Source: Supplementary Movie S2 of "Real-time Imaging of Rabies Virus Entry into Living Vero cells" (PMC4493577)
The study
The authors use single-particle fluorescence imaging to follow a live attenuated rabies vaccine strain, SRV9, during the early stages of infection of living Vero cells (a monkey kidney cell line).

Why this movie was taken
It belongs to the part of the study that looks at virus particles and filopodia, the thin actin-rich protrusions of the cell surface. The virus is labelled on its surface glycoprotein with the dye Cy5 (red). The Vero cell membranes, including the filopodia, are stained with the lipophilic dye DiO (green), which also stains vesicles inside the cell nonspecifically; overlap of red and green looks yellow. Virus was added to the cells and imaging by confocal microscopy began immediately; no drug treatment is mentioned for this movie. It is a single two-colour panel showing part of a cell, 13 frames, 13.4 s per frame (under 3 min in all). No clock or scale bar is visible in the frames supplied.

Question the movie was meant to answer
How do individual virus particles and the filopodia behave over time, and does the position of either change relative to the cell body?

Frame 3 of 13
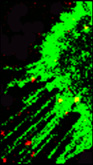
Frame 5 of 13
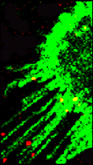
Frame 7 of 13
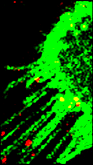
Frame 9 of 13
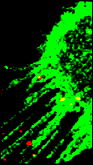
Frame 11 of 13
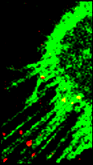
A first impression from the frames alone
The longest sustained inward run belongs to a small root particle whose protrusion does not visibly shorten. The notes treat the upper particle as the one clear case. By eye, this smaller Cy5 spot travels farther between frames 2 and 12, about four to five of its own widths. It moves inward in most intervals, roughly continuing the protrusion's axis. The thick protrusion outside it stays extended, with the same large particle still beside its outer part, and the nearby cleft between protrusions shifts much less than the virus. Whole-protrusion retraction therefore explains this case poorly. Surfing on retrograde actin flow, lateral drift with flowing membrane, or transport after uptake fit better. If so, the movie may contain two modes: virus carried with a receding edge above, and virus moving past a standing protrusion below. Linking across frames is inferred, and the outward jump from frame 1 to frame 2 could be a swap of particles.

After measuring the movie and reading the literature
One virus spot drifts past a standing protrusion
In the movie chosen to show a shortening protrusion carrying virus inward, one other virus spot of the eight followed creeps about 2.6 micrometres into the cell, farther than the protrusion beside it shortens; the cause is untested, but ordinary "surfing" like that in the paper's other movie fits best.

What cannot be tested comes first. Actin and virus uptake are unlabelled and no actin-drug movie is available, so the cause of this motion is inferred. It is one particle in one cell.

Movie S2 was published to show a virus carried inward by a shortening filopodium. The first reader pointed to a smaller spot that moves farther beside a protrusion that does not shorten. The spot is real: it is the only bright candidate within 8 px of its path in 11 of 12 frames, and it advances in all ten intervals from frame 2 to 12. Among eight spots followed over frames 4-12, only this one and the published particle move more than 5 px (11.6 and 9.6); two root spots move 3-4 px and four outer spots less than 1 px.

Two parts of the claim need narrowing. "Longest" holds only from frame 2 or later; counted from frame 1 the spot covers 10.1 px against 11.3 px for the upper particle. And the protrusion's outer ends seem to recede 2.5-7 px over frames 4-12, within a noisy measurement. After frame 6 they change by 1-2 px while the virus advances 8.9 px; the same kind of measurement detects the upper protrusion's shortening at one of two thresholds. The cleft also recedes by 1-7 px. So protrusion shortening and shared drift explain part of the run, not all of it. A swap of particles at frame 7 is unlikely but not excluded.

The speed is about 25 nm/s, or 1.5 um/min. The surfing particle in Movie S1 moves at about 24 nm/s, and HPV-16 on filopodia at 1.6-2.9 um/min together with actin flow. This favours surfing. Against it, the paper's own intracellular speeds peak near 20 nm/s (Fig 8A), so transport after uptake fits the speed too. The spot's start near the cleft edge and its steadiness tip the balance only modestly.

The source paper reports surfing and retraction in separate movies; the spot is visible but unmarked in Fig 2E. A review describes nearly the same arrangement for adenovirus. What remains is a modest new case: a surfing-like run within the movie used to illustrate retraction, without proof of two mechanisms, since the upper particle moves at a similar rate.

Two cautions on the file: frame 13 appears to follow frame 12 by about 121 s, not 13.4 s, and brightened frames show brush-shaped background patches suggesting retouching (inferred). The patches seen lie outside the track, but contrast changes limit all edge and tip measurements.

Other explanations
(a) Transport after uptake, about 25%. FOR: ends inside the DiO sheet; the paper's intracellular speed histogram (Fig 8A) peaks near 0.02 um/s, so 25 nm/s is common there. AGAINST: starts near the cleft edge within the first minutes; unusually steady. Fig 6C,E tracks are mostly more erratic. Not excluded.
(b) Edge retraction or regional drift alone, about 13%. FOR: cleft, root spots and possibly protrusion ends move the same way, and before frame 6 the spot stays near the cleft edge. AGAINST: spot goes about three times as far as root spots.
(c) Succession of particles, about 10%. FOR: second candidate in frame 7, jump in frames 1-2, better line-plus-jump fit. AGAINST: single candidate in the other 11 frames.
(d) Noise or display artefact, about 2%: spot persists for 11 frames with low random-spot density.

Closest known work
NEAREST: PMC2777510 (review, opened at passages). Its Fig 2 caption describes an adenovirus particle drifting cellward at 0.08 um/s on an expanding filopodium while a second particle on it stays still. Same arrangement; different virus, actin labelled, about three times faster.
PMC2518865 (HPV-16, opened at passages): directed motion on filopodia, 2.2 +/- 0.8 um/min, maxima 1.6 and 2.9, matched to actin flow and sensitive to cytochalasin D, jasplakinolide and blebbistatin.
PMC4493577 (source, opened): same virus; surfing in S1, retraction in S2.
LEFT AS NEW: only that one spot in the retraction movie outpaces its surroundings. Checks found no closer rhabdovirus paper.

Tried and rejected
Green-texture registration per interval: mostly 0-1 px because green is saturated. Green kymograph: no traceable beads, so membrane or actin flow not measured. Cleft apex at the high threshold: joins other holes. Tip tracing in the outermost lateral strips: broken by gaps, not used. Two resting places with a swap: worse than a line, but line plus jump is better. Speed as a test of surface against intracellular motion: rejected after Fig 8A. Frame 13: not used for tracking.

